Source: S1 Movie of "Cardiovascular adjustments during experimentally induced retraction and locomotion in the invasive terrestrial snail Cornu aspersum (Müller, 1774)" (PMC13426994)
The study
The authors film the beating heart of adult land snails (Cornu aspersum) through the intact shell and compare its activity in two experimentally induced behavioural states, using ventricular contraction times to measure heart rate and beat-to-beat variability.

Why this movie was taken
It shows one snail's heart in both states side by side. Left, "Retracted": body withdrawn, shell wrapped in parafilm with a small breathing opening, recording begun 5 min after immobilisation. Right, "Free-moving": the same snail, its shell held body-up in a clamp while its foot turns a small treadmill. There is no dye or genetic marker; red and green lasers light the shell and the view is shown in grey, cropped to an oval. In the authors' processing the heart is rotated so that the ventricle lies below and the auricle above; in their analysis, ventricular pixel intensity falls on contraction and rises on expansion. Original recordings were 0.0333 s per frame, analysed in 20 s fragments; this file's playback timing is not stated. No clock or scale bar is shown.

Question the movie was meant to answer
What are the rhythm and form of the heartbeat in each state, and do they differ between the two?

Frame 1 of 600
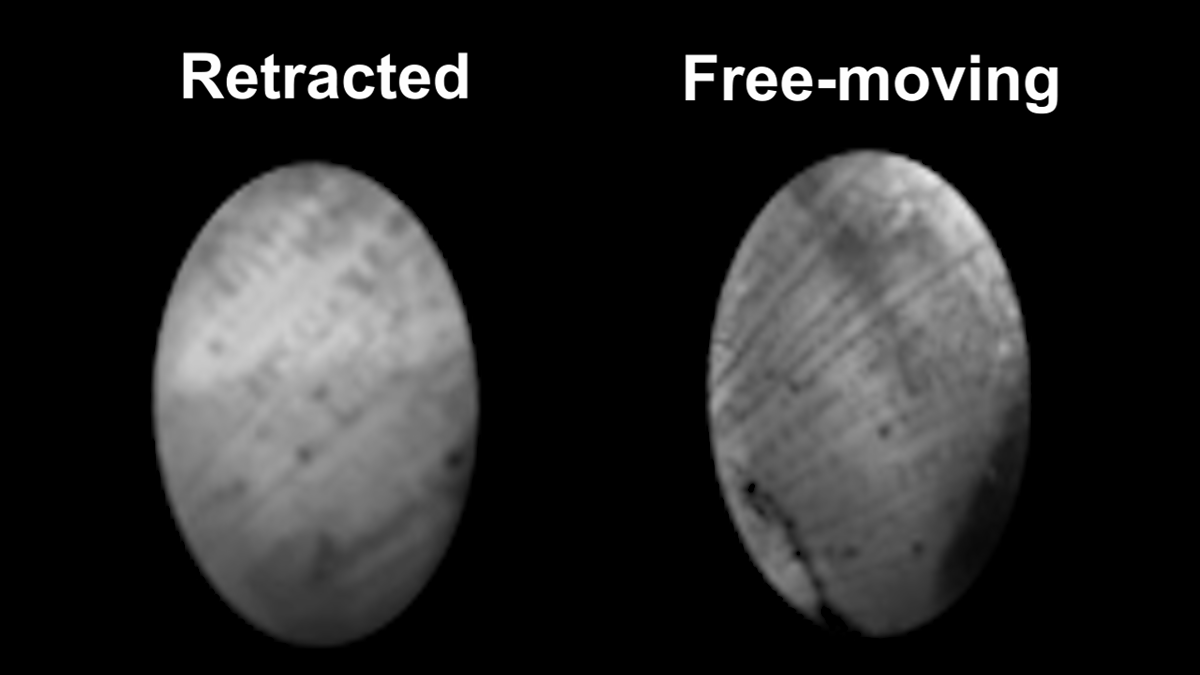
The snail's heart is a two-chambered pump in a pericardial sac beneath the shell. The thin-walled auricle receives oxygenated hemolymph from the lung and passes it through a valve into the muscular ventricle, which ejects it into the aorta. Work on other gastropods shows that the beat is myogenic: the heart muscle generates the rhythm, while nerves speed or slow it through transmitters such as serotonin and acetylcholine. Because the hemolymph also serves as the snail's hydraulic skeleton, withdrawing or crawling could change both filling pressure and neural drive. The experiment asks whether these two states alter the beat in the same animal.

In the retracted state, the auricular region above is bright and meets a dimmer ventricular region along a fairly distinct edge near mid-heart, probably the junction between chambers. That pattern would fit a filled auricle over a contracted ventricle, but the tissues may simply differ in reflectance, so one frame cannot fix the phase. In the free-moving state, the chamber boundary is harder to pick out, with a paler patch mid-heart and a dark area along one side of the ventricular end. The fine oblique lines and specks probably belong to the overlying shell; tissue that moves beneath them will reveal the beat. Rate and regularity cannot yet be judged.

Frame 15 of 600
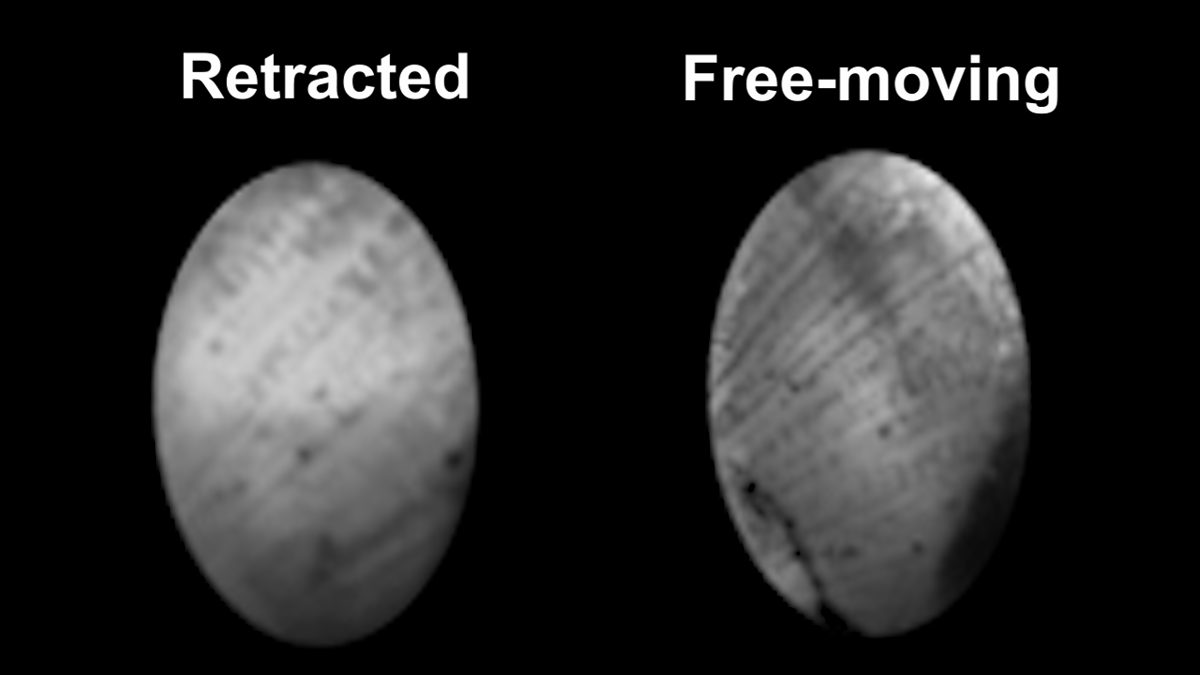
In the retracted state, the ventricle is probably contracting and the auricle filling. The bright auricular region extends steadily toward the ventricular end, and the edge between the chambers moves with it while the shell specks stay put, so tissue is moving beneath a still shell. The ventricular region also dims, which matches the authors' sign for contraction. A shortening ventricle would pull the junction toward itself and stretch the auricle. In mussels, too, auricular filling accompanies ventricular contraction (PMC5155536), probably because ejection lowers pressure in the stiff pericardial sac. The ventricle was therefore probably less contracted in frame 1 than I first suggested.

In the free-moving state, the ventricle reaches the end of a contraction and starts to refill. Its flank is darkest at about frame 6–7 and is clearly lighter by frame 15, while the mid-heart patch brightens, probably the filled auricle at its furthest reach. If the file keeps the original frame interval (600 frames would then be one 20 s fragment), this spans about half a second, only part of a beat, so the rates cannot yet be compared.

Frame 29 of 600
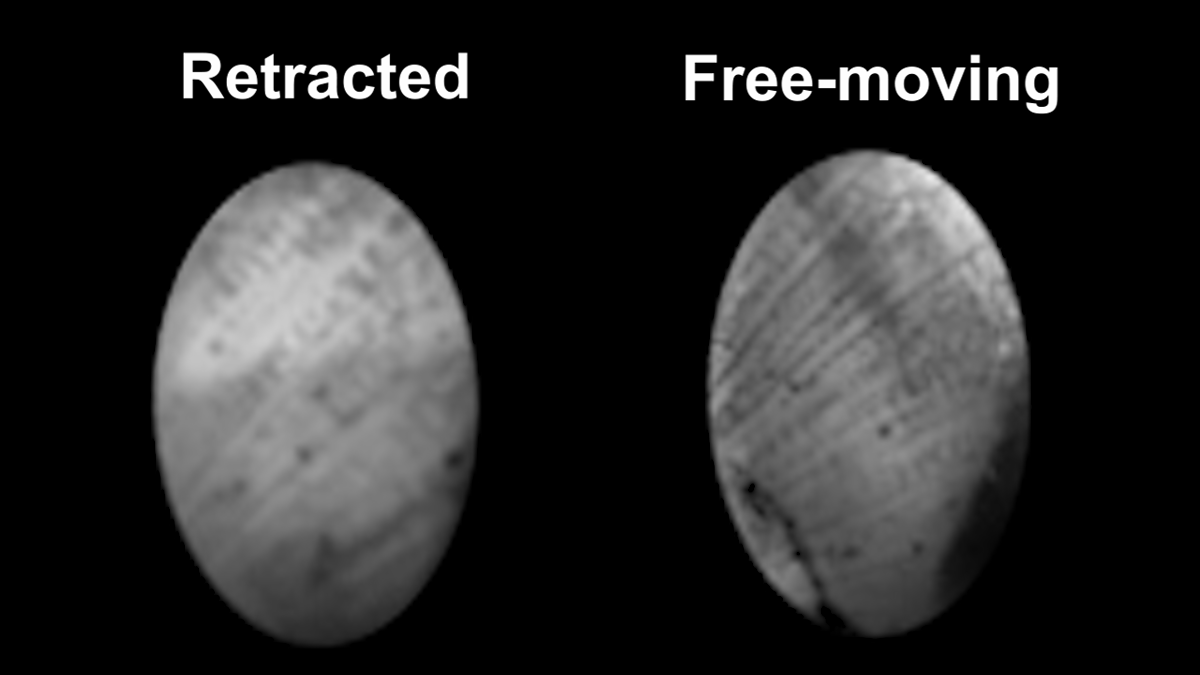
In the retracted state, the heart has switched from ventricular ejection to ventricular filling. The junction lingers near its furthest point toward the ventricular end until about frame 24. It then moves quickly toward the auricle by frame 29, while the shell specks stay put. The bright auricular region shrinks to a sharper-edged zone as the ventricular region enlarges and brightens, matching the authors' sign for expansion. The auricle is probably contracting, pushing hemolymph through the valve and stretching the relaxing ventricle. Ventricular recoil may help, but the abrupt shift after a pause suggests an active auricular stroke. At the original frame interval, most of this shift takes under 0.2 s, faster than the earlier slow advance.

In the free-moving state, the heart completes its filling stroke and begins the next ejection. The mid-heart patch collapses between frames 15 and 18 as the ventricular flank brightens to its peak, so the auricle is probably emptying into the ventricle. From about frame 22 the flank dims again, the sign for contraction, with almost no filled pause between. This is the same fast-filling, slow-ejection order as in the retracted heart. The recordings need not be synchronized, so their different timing says nothing about rate.

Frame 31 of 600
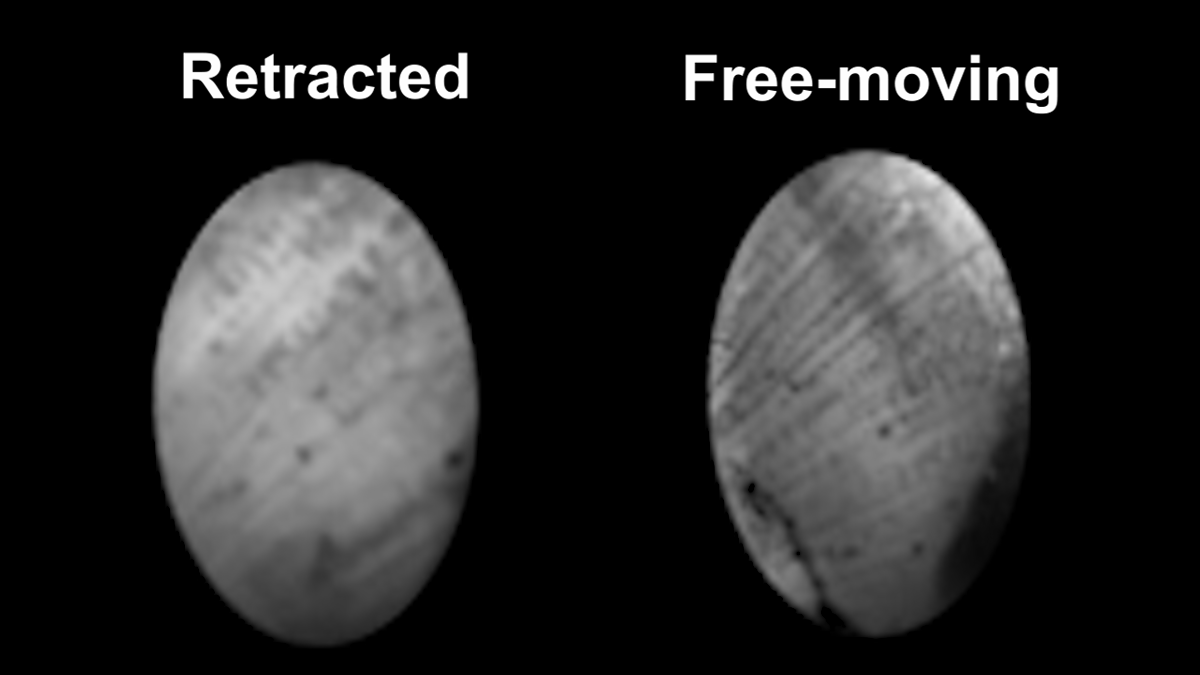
In the retracted state, the auricle is still emptying into the ventricle, and the fast filling stroke seen at frame 29 continues. The bright auricular region narrows to a band near the auricular end, while the ventricular region brightens almost throughout, matching the authors' sign for expansion. The shell specks stay put, so the tissue moves beneath them. The auricle withdraws first along one flank, by frame 30, and then along the other by frame 31. This may reflect contraction spreading across its wall, but a tilted junction moving under the shell would look similar. The boundary between chambers also softens, probably because the filling ventricle now returns light more nearly like the shrinking auricle.

At the original frame interval this takes about 0.07–0.1 s, because the file appears to skip one original frame here. That is still fast, and supports an active auricular stroke over slow passive filling.

In the free-moving state, the ventricle goes on ejecting slowly: its flank dims a little further while the auricular end hardly changes. The two hearts are thus in opposite phases at this moment.

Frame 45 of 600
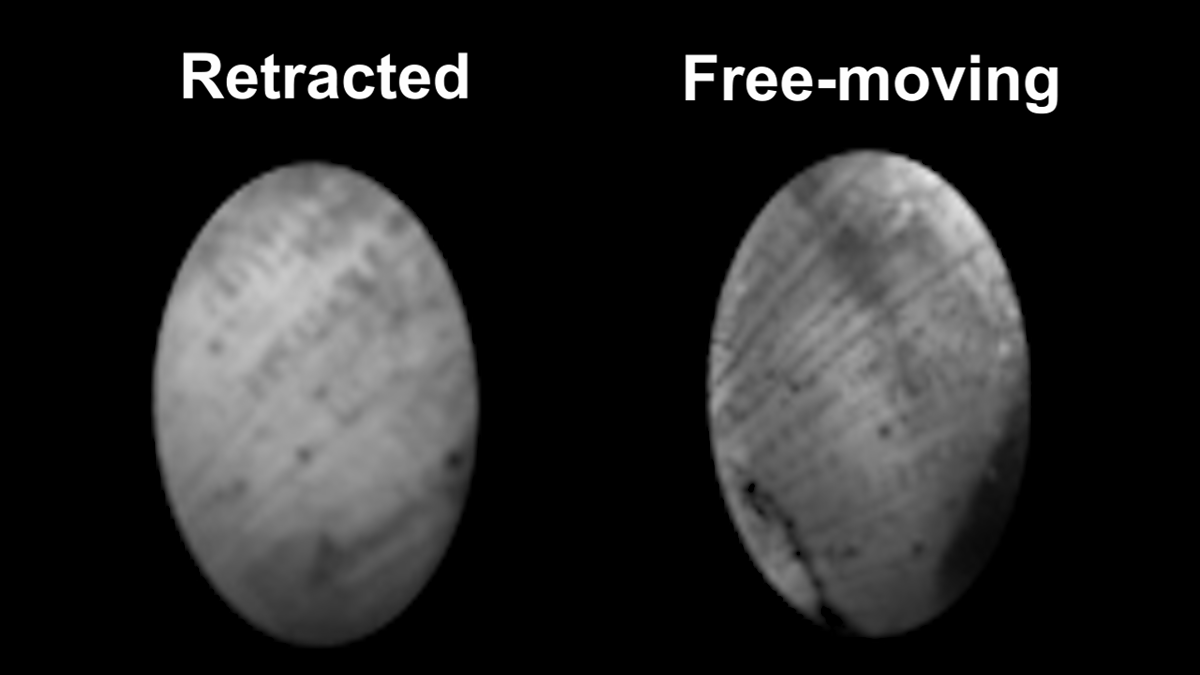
In the retracted state, the fast filling stroke has ended and the ventricle is already starting its next contraction. By about frame 33 the junction stops retreating toward the auricle, and the ventricle is brightest, probably fullest, at about frame 35. It then dims gradually, the authors' sign for contraction, losing about a fifth of its brightening by frame 45. Over the same frames the auricular zone spreads diffusely toward the ventricle, most clearly along one flank, while the shell specks stay put. Auricular refilling and ventricular ejection therefore begin together, after only a few frames of filled pause. This fits a ventricle that draws hemolymph into the auricle as it shortens.

In the free-moving state, the ventricle carries on the ejection that began near frame 22: its flank darkens steadily and is near its darkest at frame 45. Meanwhile the mid-heart patch brightens and widens from about frame 36, and a bright band moves from the auricular end toward it beneath fixed shell lines. The auricle is probably refilling as the ventricle contracts, as in the retracted heart.

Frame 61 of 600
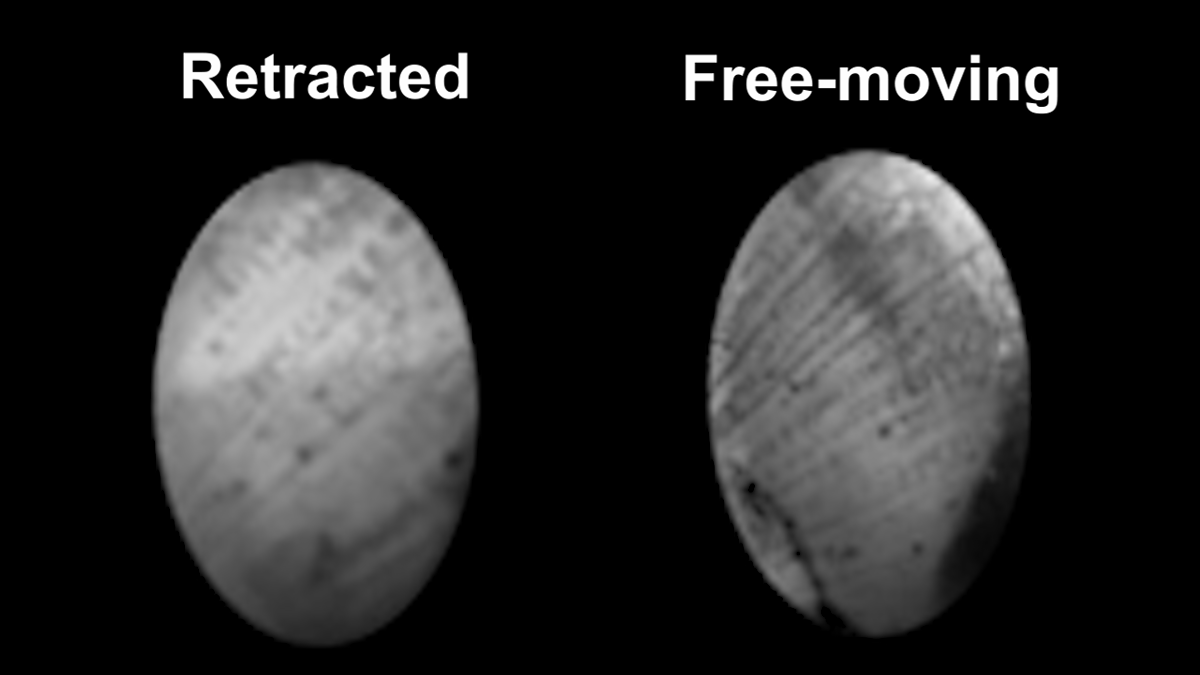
In the retracted state, the ventricle is well into its next contraction, ejecting hemolymph as the auricle refills. It dims continuously from frame 45 onward beneath the fixed shell specks, the authors' sign for contraction. At first the junction is faint; from about frame 50 the auricular zone brightens and advances toward the ventricle, first along one flank, and by frame 61 a distinct junction crosses the heart. The junction is back near its frame 1 position and moving the same way, suggesting a cycle of nearly 60 frames (about 2 s at the original interval).

In the free-moving state, the heart completes another filling stroke. The ventricular flank begins to lighten at about frame 50 and is full by 56–57, while the mid-heart patch brightens to frame 53 and then collapses by frame 56, probably as the auricle empties into the ventricle. By frame 61 the flank is dimming again. The previous stroke ran from about frame 11 to 17, so this cycle took about 39 frames (1.3 s). The free-moving heart may therefore beat about half again as fast, but one cycle each cannot establish rate or regularity.

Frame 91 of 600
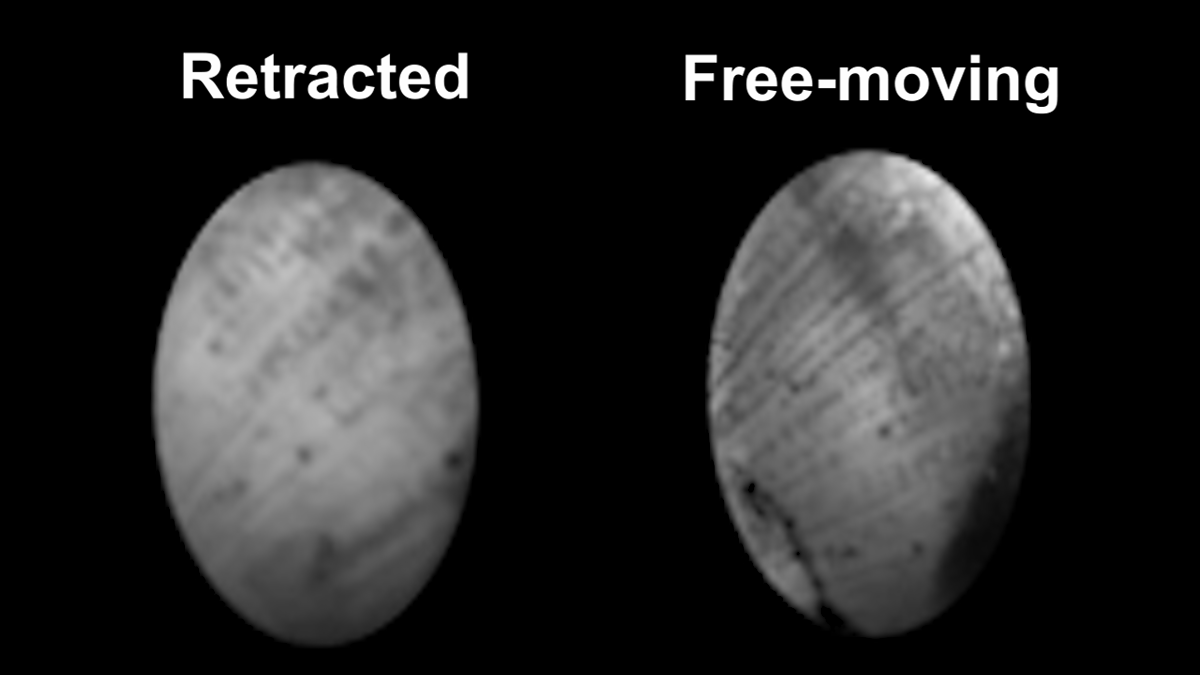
In the retracted state, the heart completes another ejection and refills the ventricle in a sequence closely matching the first. The ventricle keeps shortening and dimming as the auricle fills, and the junction advances toward the ventricular end until about frame 76. It lingers there to frame 81, then retreats rapidly by frame 86. By frame 91 the ventricle has brightened and the boundary has nearly vanished, probably because the auricle has emptied into it. This stroke follows the one at about frames 24–31 by nearly 60 frames, supporting a cycle of about 2 s at the original interval, with slow ejection and fast filling.

In the free-moving state, the ventricle goes through a whole ejection and starts to refill. Its flank dims from about frame 61 to 83, then lightens from about frame 89. The mid-heart patch stays dim until about frame 70, brightens through the ejection and is still bright at frame 91, just before the auricle empties. Refilling began near frame 50 in the previous beat, so this cycle again takes about 39 frames. The free-moving heart therefore still looks about half again as fast, and its first two cycles agree closely.

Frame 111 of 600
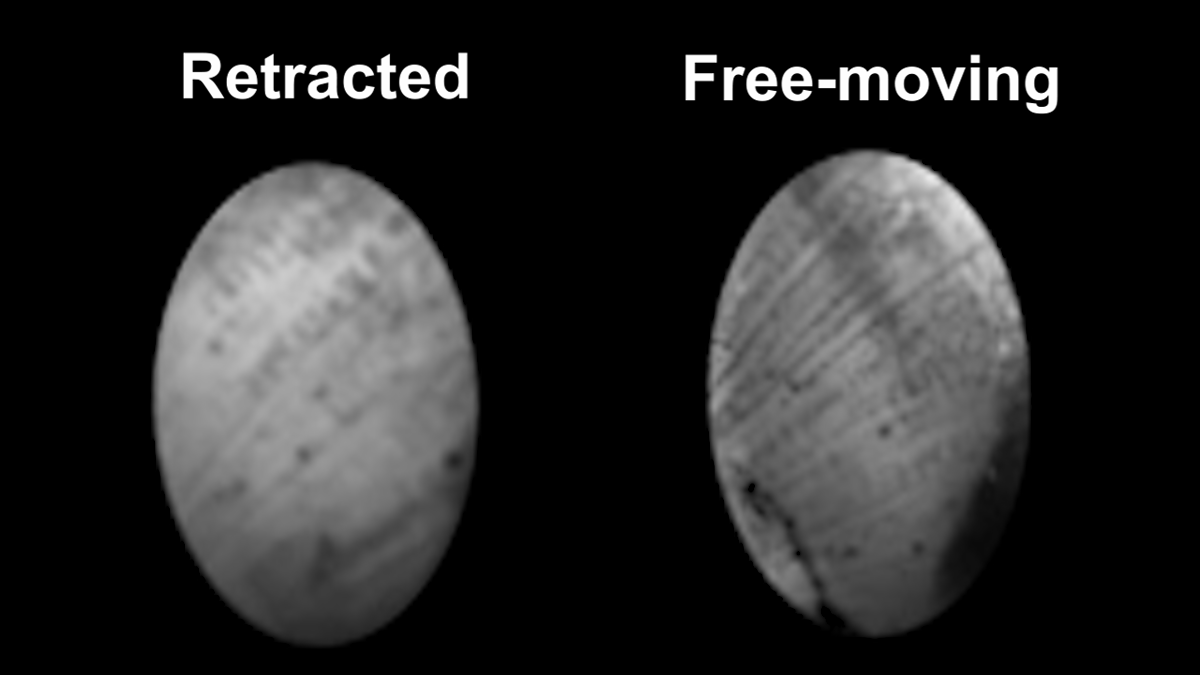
In the retracted state, the filled ventricle pauses only briefly and then starts its next contraction as the auricle refills. The heart stays almost unchanged until about frame 101, roughly 0.3 s after filling. The ventricle then dims steadily, the authors' sign for contraction, losing about a quarter of its brightening by frame 111. Over the same frames the auricular zone brightens, mostly along one flank, and stands out from the ventricle beneath the fixed shell specks. The onset of ejection and of auricular refilling again coincide, which suggests that the shortening ventricle draws hemolymph into the relaxing auricle from the lung.

In the free-moving state, the heart completes a filling stroke and begins ejecting. The mid-heart patch collapses between frames 92 and 95 as the ventricular flank brightens, probably the auricle emptying into the ventricle. The flank dims again from about frame 99, and by frame 111 the ventricle is past the middle of its ejection, while the flank toward the auricle lightens as the auricle starts to refill. The previous stroke was about 39 frames earlier. The free-moving heart still appears about half again as fast.

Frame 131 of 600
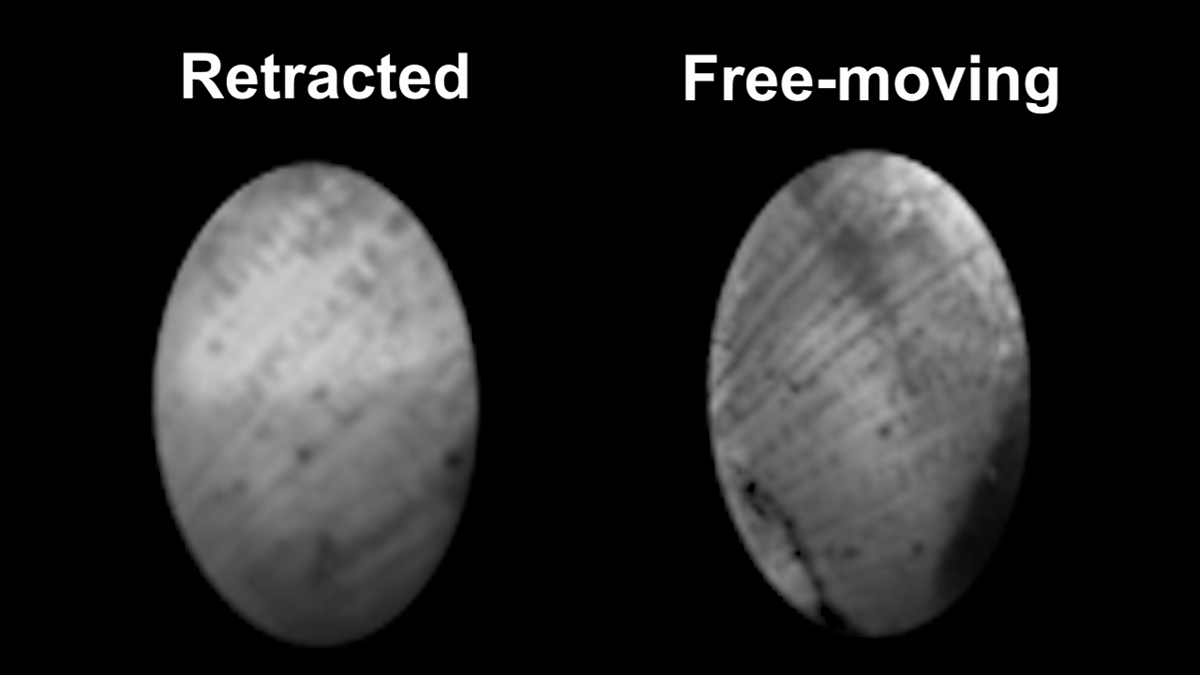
In the retracted state, the ventricle carries out most of its third ejection as the auricle fills. Around frames 114–118 the bright auricular region sharpens and advances along one flank. It reaches the other by about frame 124, and by frame 128 a clear junction crosses mid-heart, then moves little to frame 131. The ventricle dims over the same frames beneath the fixed shell specks and is close to its darkest by 131. This coupling suggests that ventricular shortening drives most auricular filling by stretching the auricle and perhaps lowering pericardial pressure. The uneven advance could reflect regional contraction or a slightly twisting heart. The junction passed mid-heart near frame 61 in the previous beat, so this beat again follows after about 60 frames, with no obvious irregularity so far.

In the free-moving state, the ventricle finishes ejecting and starts to refill: its flank is darkest at about frame 124 and lightens from about 129. The mid-heart patch brightens gradually and spreads toward the auricle during the ejection, probably as the auricle refills. Refilling began near frame 89 in the previous beat, so this cycle took about 40 frames.

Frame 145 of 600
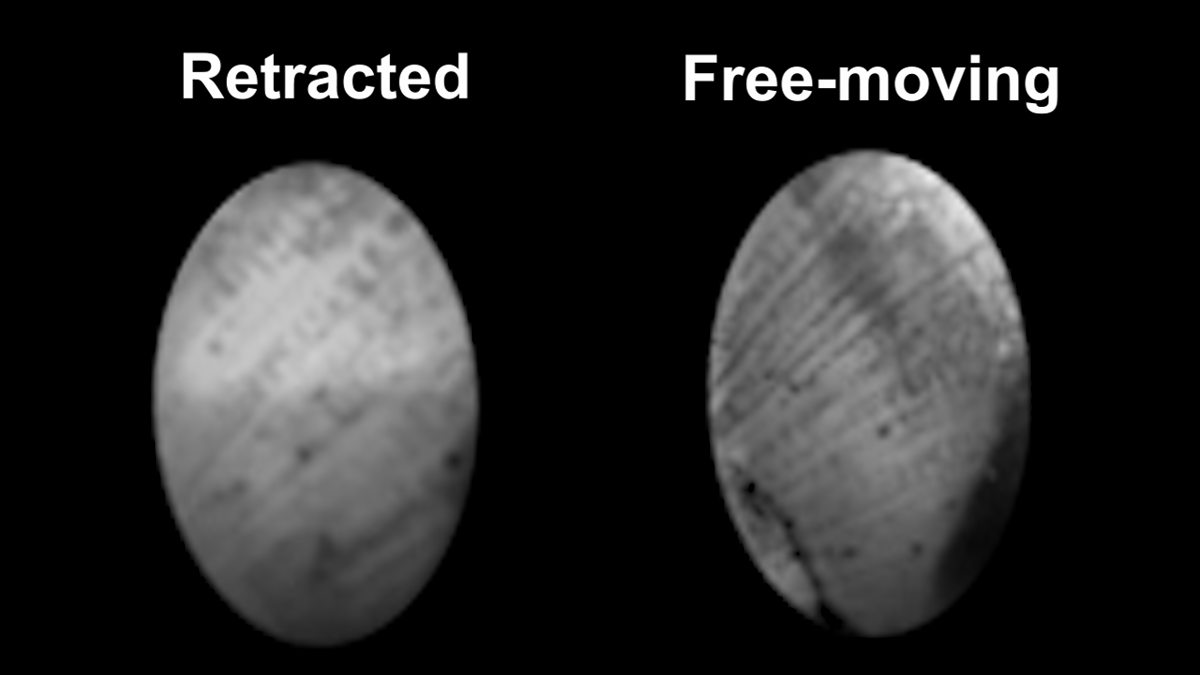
In the retracted state, the ventricle holds its contraction and then just begins to refill. The junction creeps a little further toward the ventricular end, and the ventricle stays near its darkest until about frame 143. By frame 145 it has started to brighten, the authors' sign for expansion, although the junction is still distinct. Refilling began near frames 25 and 84 in the two earlier beats and near 144 now, so both intervals are about 60 frames (2 s at the original interval). The beat has so far been steady. The contracted hold of some 14 frames recurs in each beat, so ejection ends with a sustained squeeze or a wait for the auricular stroke.

In the free-moving state, the auricle empties into the ventricle and the next ejection starts. The mid-heart patch stays bright to frame 133, then fades sharply by frame 136 as the ventricular flank brightens beneath fixed shell lines. The flank dims again from about frame 141. Strokes near frames 54, 93 and 134 put successive beats about 40 frames apart, so this heart looks fairly regular and still faster than the retracted one.

